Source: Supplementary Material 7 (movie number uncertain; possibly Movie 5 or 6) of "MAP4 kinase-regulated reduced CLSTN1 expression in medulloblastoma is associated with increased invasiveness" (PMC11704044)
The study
The authors examine the expression, location and function of CLSTN1, a neuronal membrane protein, in cultured cells of medulloblastoma, a childhood brain tumour, and its relation to MAP4 kinases.

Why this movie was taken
It belongs to a set that follows CLSTN1 in living cells. UW228 human medulloblastoma cells stably overexpress CLSTN1 fused to mNeonGreen (CLSTN1-mNG). The single grey channel is that fluorescence; brighter means more tagged protein. There is no separate marker for nucleus, membrane or organelles. Leica SP8 confocal, 63x objective, 488 nm laser; methods state one image every 30 s for 10 min (22 frames here). Cells had 24 h of DMSO solvent or the MAP4K inhibitor prostetin/12k; which applies here is not stated. No clock or scale bar is visible.

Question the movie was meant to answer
Where in the cell is CLSTN1-mNG found, and does its distribution change over the recording, and how?

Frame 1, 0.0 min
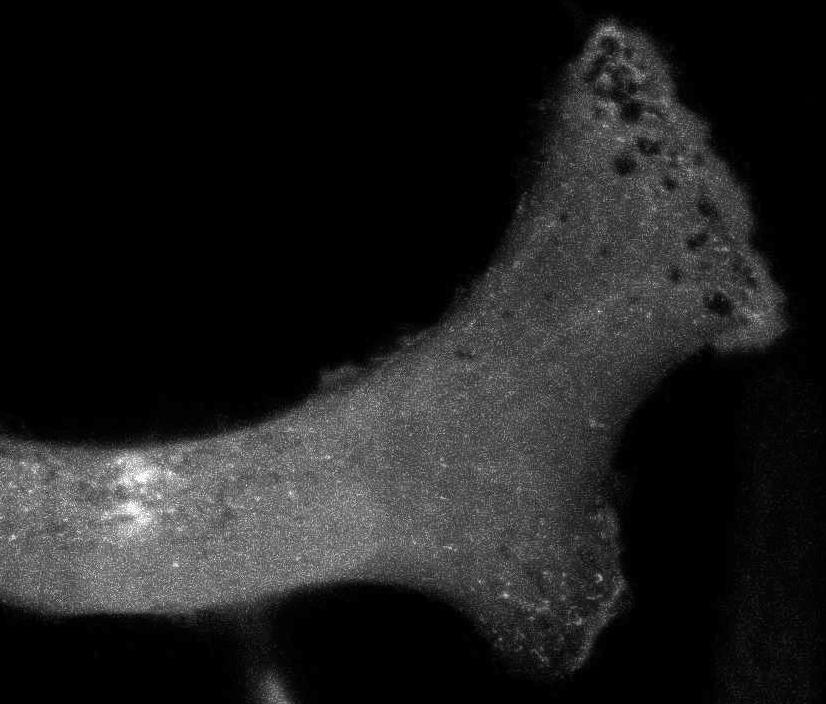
CLSTN1 is a single-pass membrane protein that, in neurons, is made in the ER, passes through the Golgi and leaves in vesicles; its cytoplasmic tail binds kinesin-1 light chain, so it can couple cargo to transport along microtubules. This UW228 cell overexpresses CLSTN1-mNG, and the movie asks whether the tagged pool is steady or moves between the Golgi, vesicles and cell edge over ten minutes, with MAP4K activity either intact or inhibited (not stated here).

The cell is spread and polarised, with a narrower body opening into two protrusions. CLSTN1-mNG is most concentrated in a patchy cluster in the body, probably the Golgi and nearby endosomes, beside a smoother zone that may be the nuclear region. Small puncta scattered from there toward the protrusions are likely transport or endocytic carriers. The smaller protrusion holds many puncta and short curved structures close to its margin, so labelled membrane has collected there. The broad protrusion instead contains round compartments that exclude the protein, some with brighter surroundings, possibly macropinosomes or other vacuoles. The even signal between these structures could be plasma membrane, ER or tag released by cleavage; without other markers these cannot be separated. One frame cannot show which structures move.

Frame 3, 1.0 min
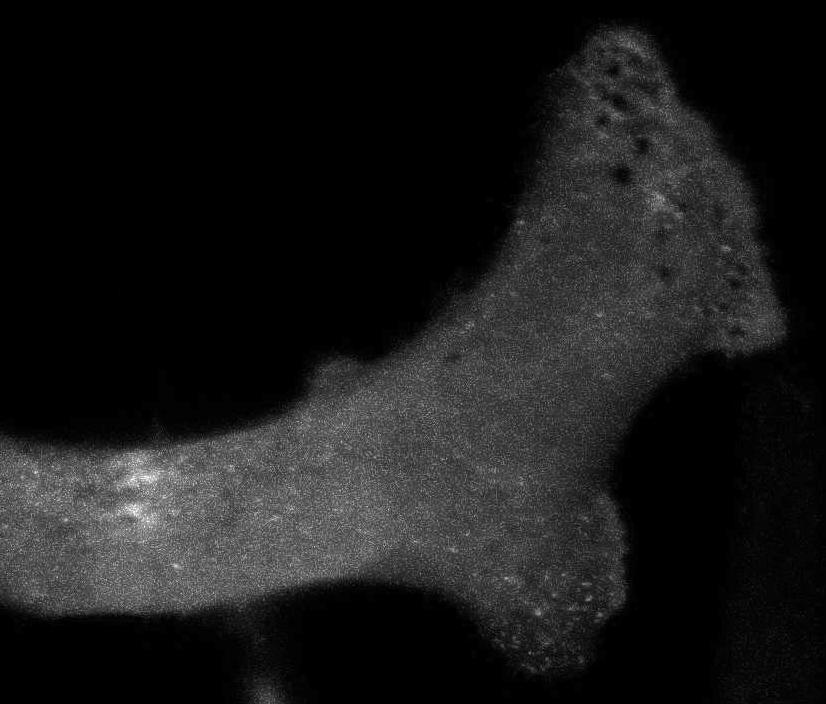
The cell keeps its central CLSTN1 store in place while membrane at its edges remodels within a minute. The two-lobed perinuclear cluster holds its position and general shape, as expected of a Golgi-centred compartment. It looks dimmer, but so does the whole cell, so bleaching or a focus shift is as likely as export.

In the broad protrusion, the vacuoles turn over: the large one near its lateral corner is gone by 0.5 min, and several along the margin shrink or disappear, while a deeper one persists and shifts slightly inward. That speed fits macropinosomes shrinking, fusing or moving out of the focal plane better than static vacuoles. A CLSTN1-rich patch also builds up just behind them, perhaps where carriers or recycling membrane gather.

The smaller protrusion loses its bright, ridged margin and curved structures and becomes rounder, with discrete puncta remaining; probably a ruffle flattened. A small bulge on the body's edge enlarges meanwhile. Thirty-second sampling is too sparse to track most puncta, so directed transport remains unproven.

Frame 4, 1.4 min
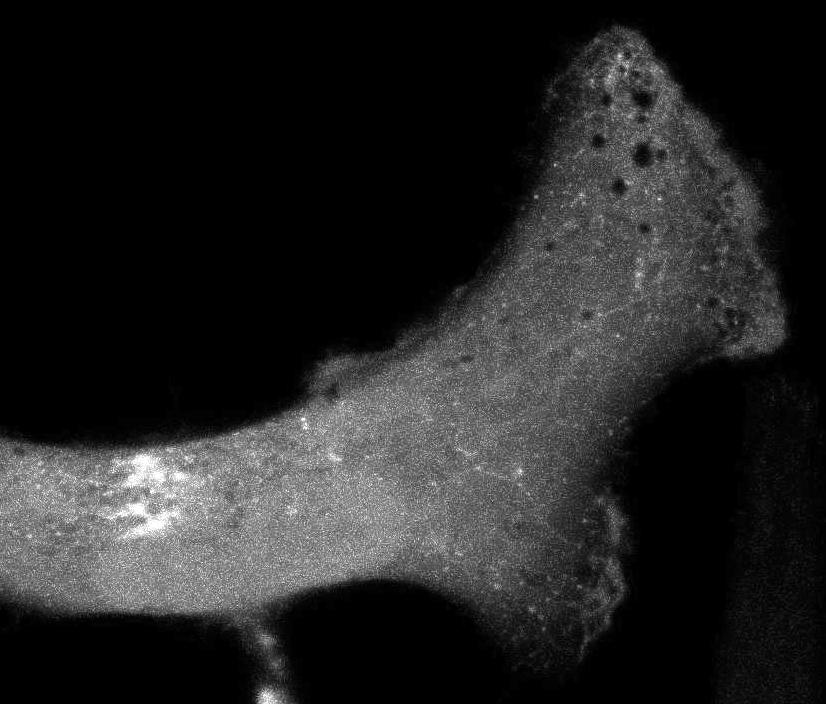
The most likely change here is that a higher slice of the same cell has come into view, not that CLSTN1 has been redistributed. The perinuclear cluster, the cytoplasm and the thin process beneath the body all brighten together within 30 s, too fast and too widespread for new synthesis. This recovery also argues that the earlier dimming was mainly focus, not bleaching or export. The cluster now resolves into branched, separate pieces, consistent with Golgi ribbon and adjoining endosomes.

The smaller protrusion shows its ridged margin again while many of its puncta disappear. My earlier "flattened ruffle" is therefore doubtful: the puncta may lie near the ventral membrane and the ruffle above them. Similarly, the vacuoles in the broad protrusion look larger and sharper, so some of their apparent turnover may be depth.

The edge bulge now has a folded outline around a darker hollow, suggesting a ruffle. Short bright strings in the body could be tubular carriers, but their movement cannot be traced.

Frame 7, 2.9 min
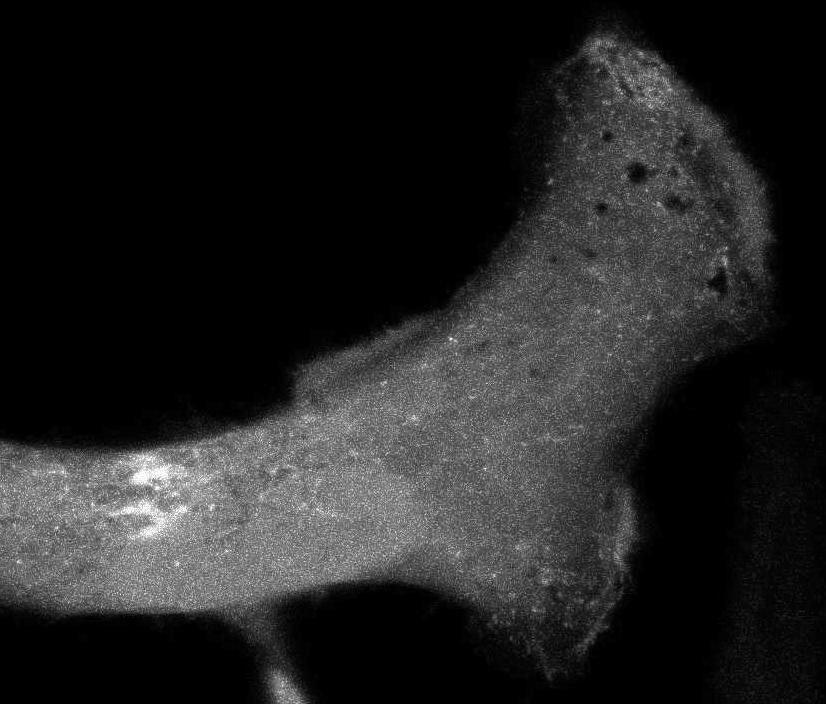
The cell is reshaping its CLSTN1-bearing surface while its central store stays put. The small ruffle on the body's concave edge spreads along that side into a long, thin veil with a dark groove behind it, mostly between 1.9 and 2.4 min, probably actin-driven.

In the broad protrusion, the lateral corner draws back and the front becomes a smooth, rounded band. The largest persistent vacuole drifts a short way toward the body over successive frames, supporting inward movement of macropinosome-like compartments; vacuoles nearer the tip vanish and CLSTN1-rich membrane occupies that area. An angular dark space near the retracting corner could be a new vacuole or a gap between folds.

In the smaller protrusion, puncta reappear beside the ridge, so my suggestion that they occupy separate planes is weakened. The perinuclear cluster keeps its layout. Beside it, the smooth, puncta-free oval is probably the nucleus; its diffuse signal might include cleaved tag, or membrane above and below.

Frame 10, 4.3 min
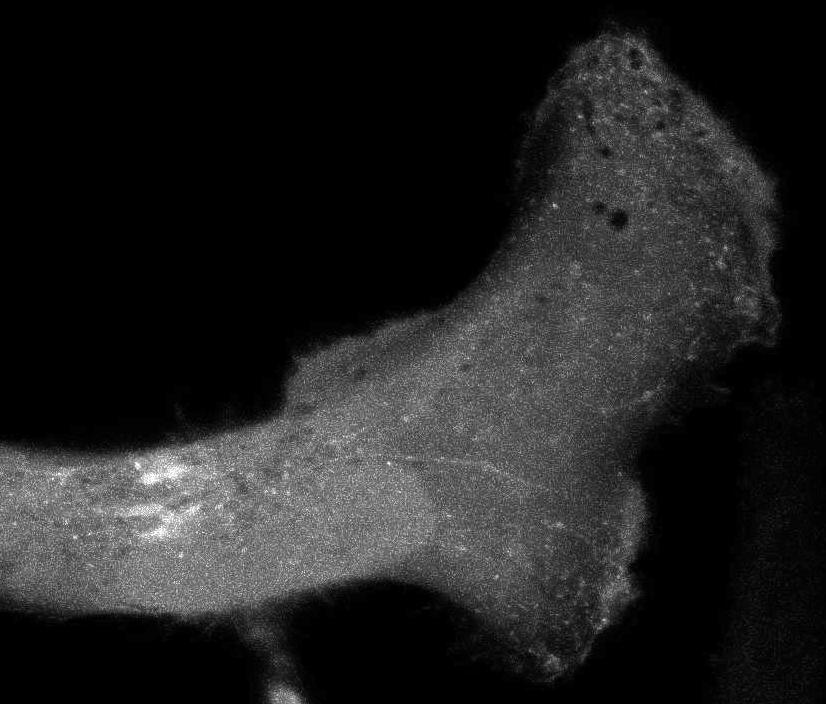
The cell is carrying vacuoles inward selectively while its CLSTN1-rich edge keeps ruffling. The largest vacuole in the broad protrusion advances toward the body at every time point, about 4.5 µm in all or roughly 3 µm per minute, whereas a smaller one ahead of it stays almost fixed until the two lie side by side, still separate. Cell drift or bulk cytoplasmic flow should have moved both, so transport of individual macropinosome-like compartments, perhaps by dynein, is more likely.

The angular space near the lateral corner is gone by 3.3 min, and a folded, CLSTN1-bearing ridge forms there; the corner is ruffling again, not simply retracting. The tip's bright patch disperses while new vacuoles appear, consistent with renewed uptake.

By 4.3 min a long, thin CLSTN1-positive line crosses from near the nucleus toward the smaller protrusion, faintly begun at 3.8 min. It could be a membrane tubule or carriers aligned on a microtubule, or a surface fold. The perinuclear cluster keeps its layout but moves about 0.9 µm toward the protrusions, opposite to the vacuole, so the store is being carried forward without breaking up. The smooth oval's clearer boundary strengthens its identification as the nucleus.

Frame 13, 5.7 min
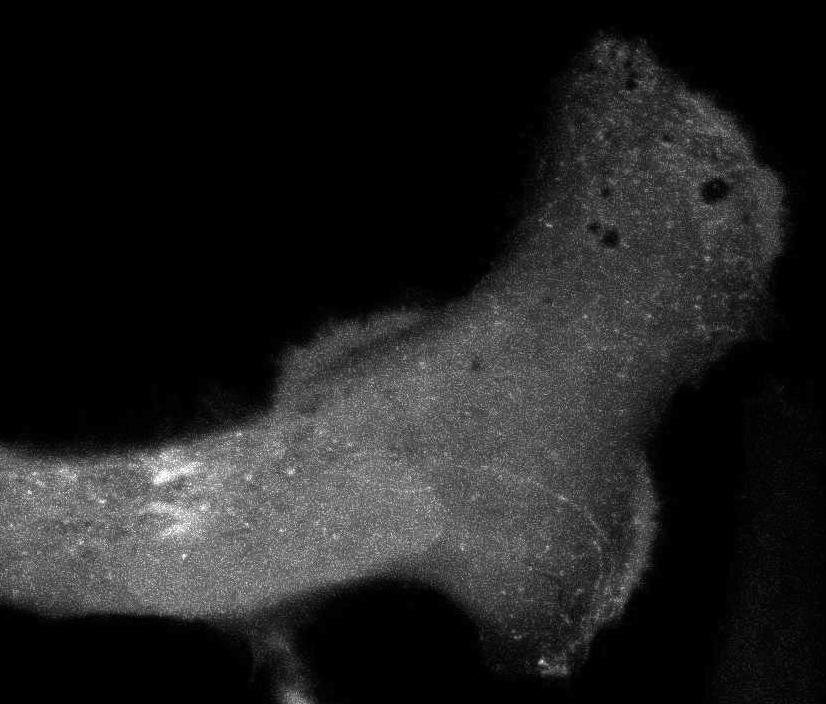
The cell appears to take up a large new macropinosome at its ruffling edge while CLSTN1-positive membrane extends toward the smaller protrusion. Just behind the broad protrusion's lateral margin, small dark gaps at 4.8 min give way to an irregular cavity at 5.2 min and a larger, rounder one by 5.7 min, probably fluid enclosed by the ruffle, perhaps with fusion of smaller vacuoles. Meanwhile the folded, punctate corner flattens.

The older vacuole pair now moves inward together and slows, while a smaller one behind closes in. The pair may be tethered, and this shared movement weakens my earlier case against bulk flow, although their unequal speeds still favour individual transport.

The thin CLSTN1 line shifts outward, mostly between 4.8 and 5.2 min: its nuclear-side part fades while its far end reaches and curves along the smaller protrusion's margin. That favours a tubular carrier, possibly kinesin-driven along a microtubule, over a fixed fold, though focus could contribute. The perinuclear cluster advances by a further 1.2 µm or so toward the protrusions while the vacuole pair moves the other way; one bulk stream could not drive both.

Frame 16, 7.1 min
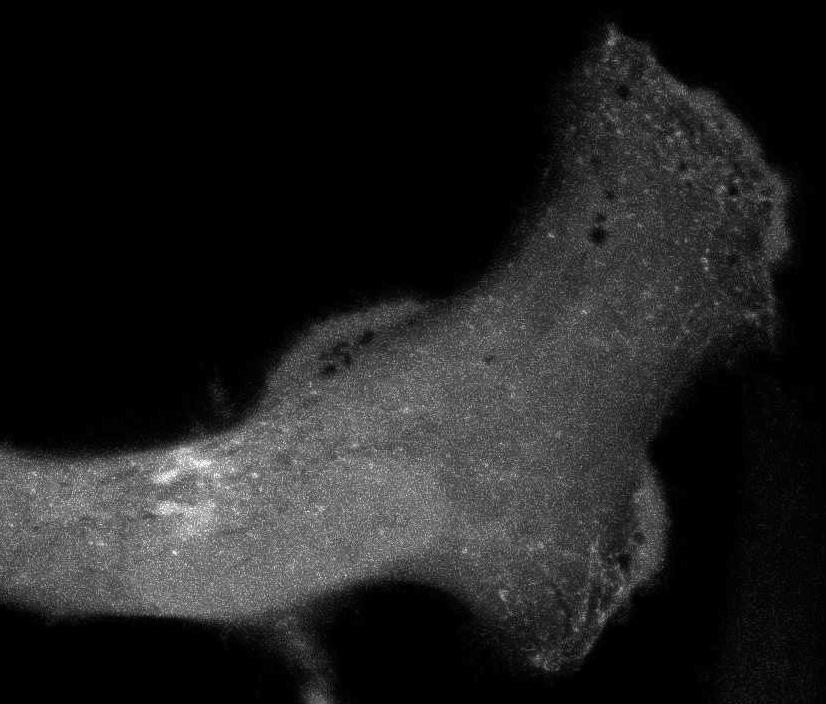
The cell appears to be turning ruffles into internal vacuoles at several edges at once. Along the body's concave edge, the long dark groove behind the CLSTN1-bearing veil breaks up, mostly between 6.2 and 6.7 min, into a row of separate round compartments that cluster by 7.1 min; probably the folded membrane has sealed into macropinosomes. Similar vacuoles appear behind the smaller protrusion's margin.

The large macropinosome in the broad protrusion persists to 6.2 min but is gone by 6.7 min, with only smaller gaps nearby. Collapse, fragmentation or a move out of focus could explain this. The older pair stops advancing and pivots, so its inward transport is intermittent.

CLSTN1-positive threads now multiply in the smaller protrusion and at the broad protrusion's corner, while the long line's nuclear-side part disappears. My single-carrier interpretation is therefore weaker: these may be endosomal tubules or folds of surface membrane, brought out partly by focus. The perinuclear store again moves about 1 µm toward the protrusions, with only small changes in its branches, so its forward drift continues while vacuole transport pauses.

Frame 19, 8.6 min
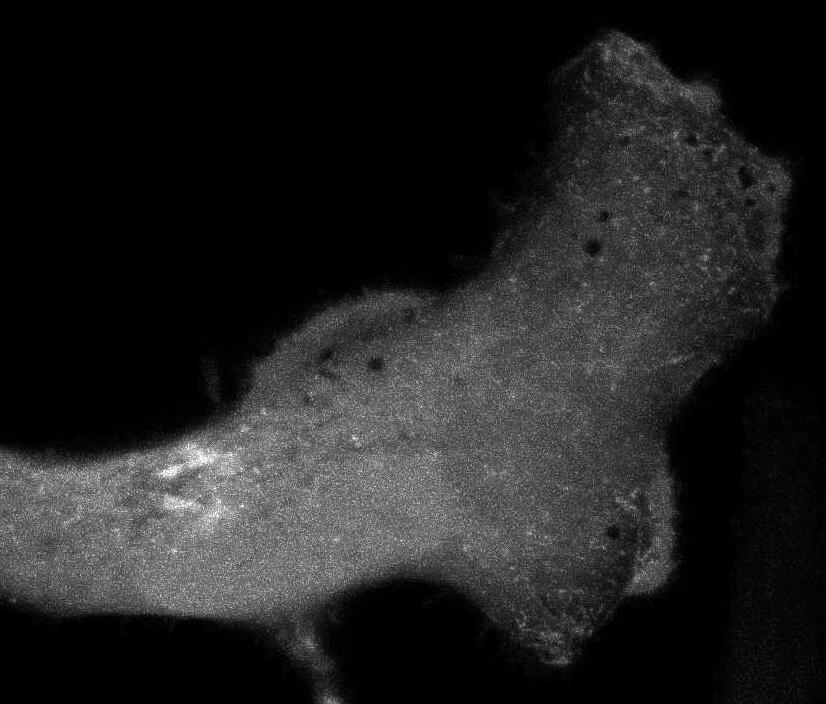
The cell appears to be consolidating newly internalised fluid at its concave edge while CLSTN1's perinuclear store is carried slowly forward. The clustered compartments behind the veil give way to a branched cavity at 7.6 min and a larger, rounder vacuole by 8.1 min, which then shrinks and shifts slightly inward. Macropinosome fusion followed by fluid loss would fit, though identities cannot be traced with certainty; the veil persists, with a dark groove behind it again, so ruffling probably continues. The store moves about 1 µm toward the protrusions and slightly toward this ruffling edge, staying together as it goes.

In the broad protrusion, the larger old vacuole resumes moving inward while its smaller partner stays almost still, widening their gap from about 1.6 to 3.1 µm. This weakens my tethering idea and again favours individual transport. The front indents beside the tip, while new vacuoles appear behind the lateral corner.

In the smaller protrusion, long CLSTN1-positive threads give way to short pieces near the tip and margin, whose ridge thickens. Transient tubules or refolding surface membrane could explain this; stable tracks seem less likely.

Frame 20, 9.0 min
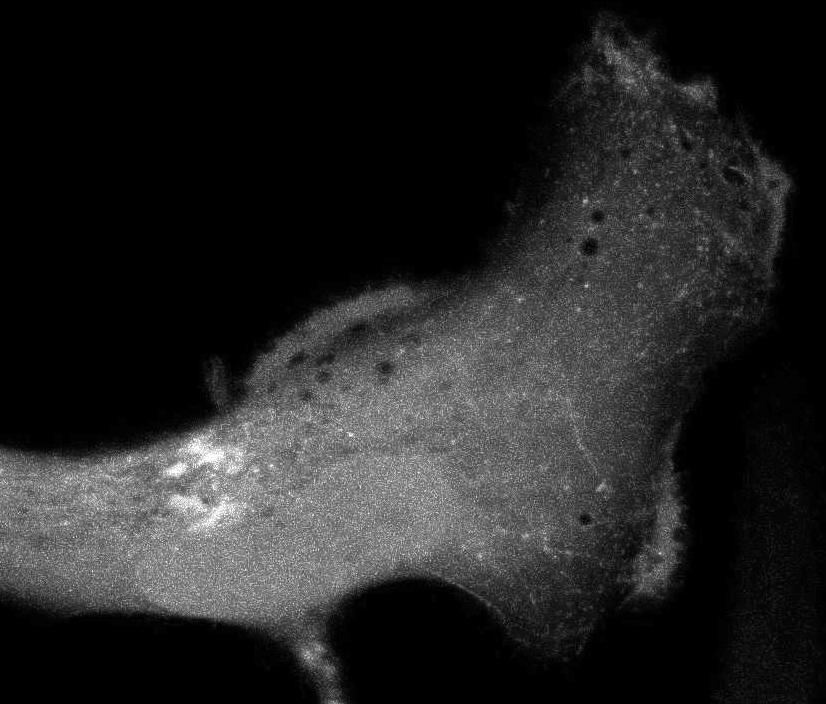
The optical section has probably moved higher into the cell, so most of this change reveals depth rather than CLSTN1 redistribution. Within 30 s the perinuclear cluster, cell body and thin process brighten together, while the thin ends of both protrusions fade except for their raised, CLSTN1-bearing ruffles. The short threads at the smaller protrusion's tip vanish with that thin layer, so they probably lie near the ventral surface.

The nucleus appears as a large, smooth oval that brightens along with the cytoplasm: its signal still about equals that of the cytoplasm beside it and stays a little above that of the thinner region ahead. This is the same balance as in the earlier, lower slices. A nucleus this bright at two depths favours some soluble tag inside, perhaps a cleaved CLSTN1 fragment, but out-of-focus membrane is not excluded.

A fine CLSTN1-positive line also reappears from near the nucleus toward puncta in the smaller protrusion; at this depth an internal tubule or aligned carriers seem likelier than a surface fold. Nearby, a vacuole lies further inward, if it is the same one. More vacuoles show behind the veil, though some may simply have come into focus.

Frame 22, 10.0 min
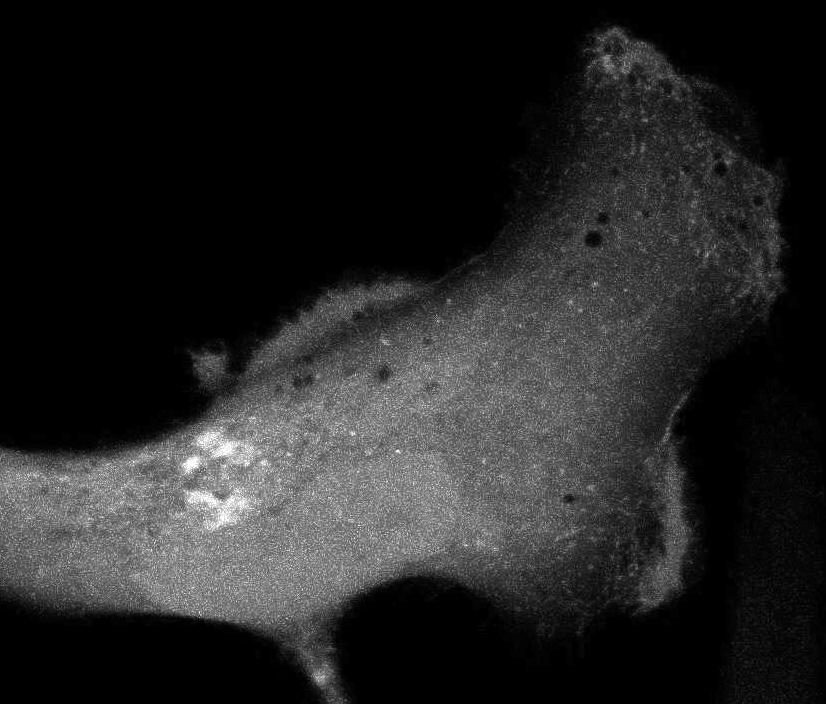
The cell ends the recording with CLSTN1 still concentrated in its perinuclear store, while edge ruffling and vacuole traffic continue. The cluster moves about another 1 µm toward the protrusions, bringing its total advance since the start to roughly 7-8 µm, and shows no net dispersal; the nucleus has advanced by a similar distance.

In the smaller protrusion, a vacuole moves steadily toward the nucleus at both steps while shrinking, as expected for a maturing macropinosome. In the broad protrusion, however, the large older vacuole shifts back toward the tip and its gap to the smaller one narrows. My dynein-only idea is thus too simple: opposing motors or local cytoplasmic movements may contribute.

The irregular cavity at the lateral corner gives way to a smaller, round vacuole, suggesting that a fold closed. Fewer vacuoles remain behind the veil, whose margin becomes fringed, and a small neighbouring flap swells into a compact knob, probably an active ruffle.

The fine line near the nucleus is gone by 9.5 min, so it was transient or left focus. A short rod-like structure above the nucleus appears only at 9.5 min, possibly a fast carrier, but thirty-second sampling cannot show its path or whether MAP4K inhibition matters.

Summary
CLSTN1-mNG is held mainly in a patchy perinuclear store, probably Golgi and nearby endosomes, with weaker signal in puncta, diffuse cytoplasm and ruffling edges. The store advanced steadily toward the protrusions by about 7-8 µm; the nucleus advanced by 6-7 µm and the base of the thin process by about 4-5 µm, while the faint neighbouring structure stayed fixed. A small part of this, around 1.4 min, reflects a focus step. A wider view of the same recording shows that the cell also has a long rear arm, and that the thin process joins it to a neighbouring cell. That arm thinned from about 12 to 5 µm near its end while its tip extended some 9 µm the opposite way, so the cell is stretching and shifting its contents forward; migration of the whole cell is not shown. The broad protrusion's lateral front advanced up to 5 µm while its corner withdrew about 2 µm, and the smaller protrusion's side margin extended about 7 µm. The veil on the concave edge spread from about 1.9 min and was followed by round vacuoles near 7 min. A large cavity formed in the broad protrusion by 5.7 min and was gone by 6.7 min. An older vacuole there moved inward intermittently by nearly 10 µm, against the body's advance, before slipping back slightly. Shared brightening at 1.4 and 9.0 min probably came from focus, not redistribution. The wider view's clock shows exact 30 s steps ending at 10.5 min, so the label times run about 5% short.

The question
The movie answers partly. CLSTN1-mNG is strongest in the perinuclear cluster throughout, and is also seen in puncta, threads, ruffles and diffusely through the cell. The main pool does not disperse; it changes shape and moves forward with the nucleus. The peripheral pool does change: puncta and curved structures in the smaller protrusion (0.0 min) give way to a ridge (1.4 min), a line (5.7 min) and short pieces (8.6 min). Focus changes explain some of this. Another CLSTN1-mNG cell of the same set shows similar long lines beside its perinuclear store, which favours tubular carriers over chance folds. Organelle identity, directed transport and any effect of MAP4K inhibition cannot be determined without markers, faster imaging or the treatment label.

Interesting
First, nucleus and perinuclear store advance together while the front margins extend and the rear arm thins. This could be coupled nucleus-Golgi movement as cytoplasm is drawn or pushed forward in a polarising cell. I am confident of the movement, less so of the mechanism. Nuclear and Golgi markers, with myosin II or dynein inhibition, would test it.

Second, vacuoles form behind ruffles, and most show no clear CLSTN1-rich rim. They may be macropinosomes whose membrane excludes or quickly loses CLSTN1. In other cells full-length calsyntenin-1 is rarely found at the surface because it is efficiently cleaved (PMC3414480), which would also leave little to internalise. I am moderately sure of macropinocytosis, unsure of sorting. Fluorescent dextran, a general membrane dye and a macropinocytosis inhibitor such as EIPA would help.

Third, the smooth presumed nucleus is about as bright as adjoining cytoplasm from start to end, at more than one focal depth. Gamma-secretase releases a soluble intracellular fragment of calsyntenin-1 (PMC3637299); if the mNeonGreen is on that end, the fragment could enter the nucleus, though free tag or out-of-focus membrane is possible. Confidence is low to moderate. A DNA dye with z-stacks, immunoblotting for fragments and secretase inhibition would distinguish these.

